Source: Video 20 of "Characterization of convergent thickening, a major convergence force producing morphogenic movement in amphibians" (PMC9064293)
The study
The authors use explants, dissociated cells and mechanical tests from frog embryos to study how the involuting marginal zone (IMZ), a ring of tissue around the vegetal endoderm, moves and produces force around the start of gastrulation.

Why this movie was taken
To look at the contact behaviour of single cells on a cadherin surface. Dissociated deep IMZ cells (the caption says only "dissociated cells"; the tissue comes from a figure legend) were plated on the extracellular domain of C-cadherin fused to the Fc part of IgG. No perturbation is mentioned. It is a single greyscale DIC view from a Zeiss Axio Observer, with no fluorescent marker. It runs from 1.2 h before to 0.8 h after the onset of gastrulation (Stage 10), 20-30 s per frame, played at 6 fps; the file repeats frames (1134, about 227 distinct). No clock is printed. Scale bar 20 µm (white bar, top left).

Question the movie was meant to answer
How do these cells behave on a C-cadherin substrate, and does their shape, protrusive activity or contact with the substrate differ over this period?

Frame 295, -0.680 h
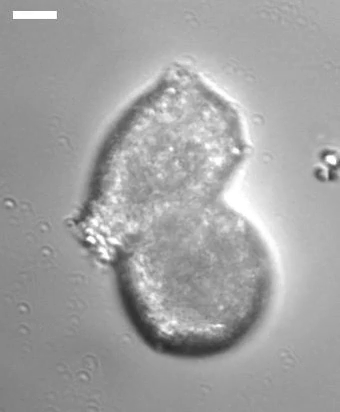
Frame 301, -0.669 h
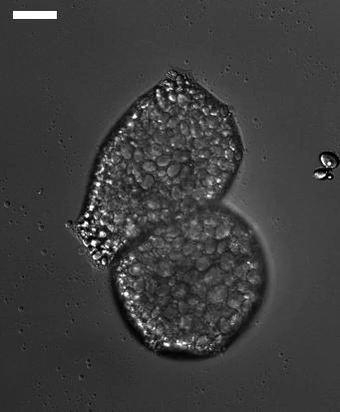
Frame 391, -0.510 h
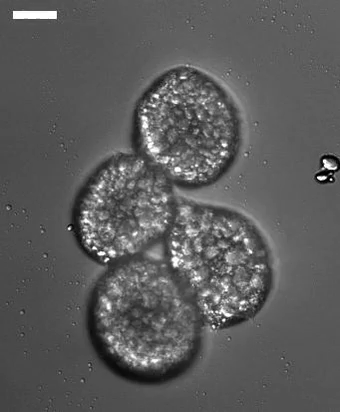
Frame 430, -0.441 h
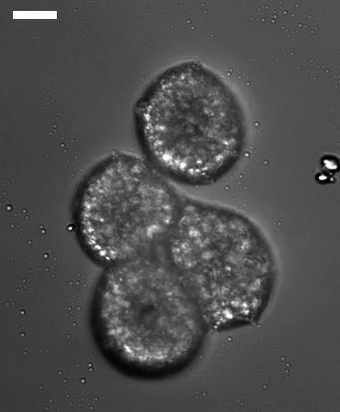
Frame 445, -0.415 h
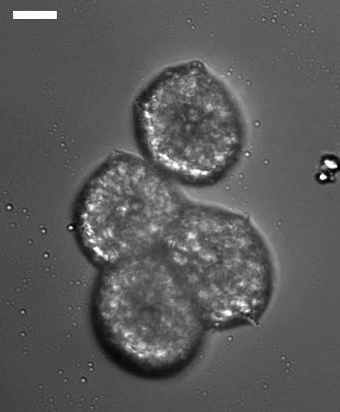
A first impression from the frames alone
Daughters rebuild protrusions close to the mother's former attachment sites. Seen: before division the upper cell holds three sites: free-end peak, one flank corner, and the extension beside the junction. Division leaves two compact cells with only a trace of the peak. From about -0.44 h the free daughter re-forms a peak near the old peak. From about -0.37 h it forms a flank corner near the mother's corner. By about -0.23 h its sister has pushed a yolk-filled corner back to nearly the place of the old extension. Judged against the fixed particle clump, the returns fall within roughly 5-10 µm. Known: in other adherent cells, retraction fibres or residual adhesions survive mitosis and guide respreading. Inference: adhesive remnants on the cadherin could preserve a map of the mother's grips. The notes call division a reset and do not consider such memory. Cluster geometry, which leaves only certain edges free, could give the same result.

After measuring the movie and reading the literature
No memory shown; daughters respread where mother sat
In the one division that could be tested, two frog embryo daughter cells on a cadherin-coated surface respread over most of their mother's area, but their new corners lay no closer to her old grip points than random positions on their free edges would.

Whether attachments survive this division cannot be tested here: the division itself was not filmed, and DIC shows no molecular contacts. What follows rests on one division.

The film shows two cells becoming four on a cadherin-coated surface. The upper cell, before dividing, grips at a pointed free end, a flank corner and a yolk-filled extension. Its daughters are compact, then push out corners. The first reader saw these returning to the mother's sites and suggested a map left on the cadherin.

Part of the coincidence is real. Stage movement is under 3 µm. The free daughter's new peak lies 7-11 µm from the old one and its flank corner 3.5-9 µm from the old corner. The sister's yolk-filled corner is looser: 12-16 µm from the old tip and moving away.

The specificity is not shown. Only one of five, two of five and two of six daughter corners, at three successive times, lie within 10 µm of a named grip, where chance placement expects 1.3-1.5. Others lie 21-41 µm away, one of them emerging about as early as the new peak. Random points on the free edges match about as well (p = 0.17-0.52; down to 0.06 with picking error). Simulated memory at all three sites with 6 µm scatter would be detected 87% of the time; a looser or partial bias would be missed.

The daughters do stay in place: they refill 87-91% of the mother's area, displaced by only 3-5 µm at best fit. This fits plain respreading in place, and would equally fit memory. Turning them by 180 degrees lowers the overlap only from about 0.75 to 0.66, so little detailed shape is retained. At the old peak the edge rounds outward beyond the old tip before the new peak rises to one side. The lower cell, without visible comparable grips, also yields daughters that make corners. That free edges decide where corners form is inference.

Between frames 361 and 365, nominally half a minute, an elongated mother is replaced by two separate cells, the film's largest outline change. The frame count falls 7-45 minutes short of the stated duration. Very probably footage was cut, so quoted times are approximate.

The source paper says cells re-spread after divisions on this substrate and plots only spreading rate. Respreading into the mother's footprint, guided by retraction fibres and integrin adhesions, is established in human cells (PMC7614879). Verdict: ordinary respreading in place; memory not supported. A decisive test needs many divisions with labelled membrane and contact imaging through mitosis.

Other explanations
1. Adhesive remnants or retraction fibres guide respreading (about 15%). FOR: two near coincidences; 87-91% refilling; known on integrin substrates. AGAINST: random placement does about as well; a 180-degree turn loses little overlap; no fibre seen in background-subtracted frames 365-445 although later corner spikes are resolved. That absence is weak, as DIC cannot see thin fibres under the dark cell rim.
2. Incomplete detachment: the peak never fully left (compatible with the best explanation; frames 365-371 keep a flat tip). AGAINST for the flank: its corner had rounded off by about frame 341-351, before division.
3. Debris landmarks: particles lie at the flank and extension sites and near the peak, and could catch cells (about 5%). AGAINST: many particles have no corner. Not measured.
4. Drift or refocus making the match: rejected for position. The probable cut does undermine timing and continuity.

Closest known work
PMC7614879 (opened), the nearest: in MCF10A cells retraction fibres and residual integrin adhesions act as a memory, and daughters respread into the mother's footprint (Jaccard index). Same: daughters refill the mother's area. Differs: integrin-ECM contacts, human cells, fibres shown. PMC9064293 (source, opened): respreading after division on C-cadherin-Fc stated, position not analysed. PMC9106588 and PMC10104879 (abstract openings only): integrin adhesion in mitosis. Six searches gave no paper on adhesion memory through mitosis on cadherin. Left as new: only the measured overlap of one division on cadherin; no new mechanism.

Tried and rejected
Automatic curvature corners: contaminated by particles and halo, so corners were picked by hand and perturbed for error. Mother's shoulder as a fourth site: weakens the match. Extension's front edge instead of its tip: not significant either. Footprint overlap as a test of memory: high, but does not discriminate. Fibre search by background subtraction: none seen. The lower-left cell's late contraction (frames 1021-1071) was viewed, not measured. My first wording, that the mother's outline 'nearly coincides' with the daughters', was too strong: Jaccard is 0.75.

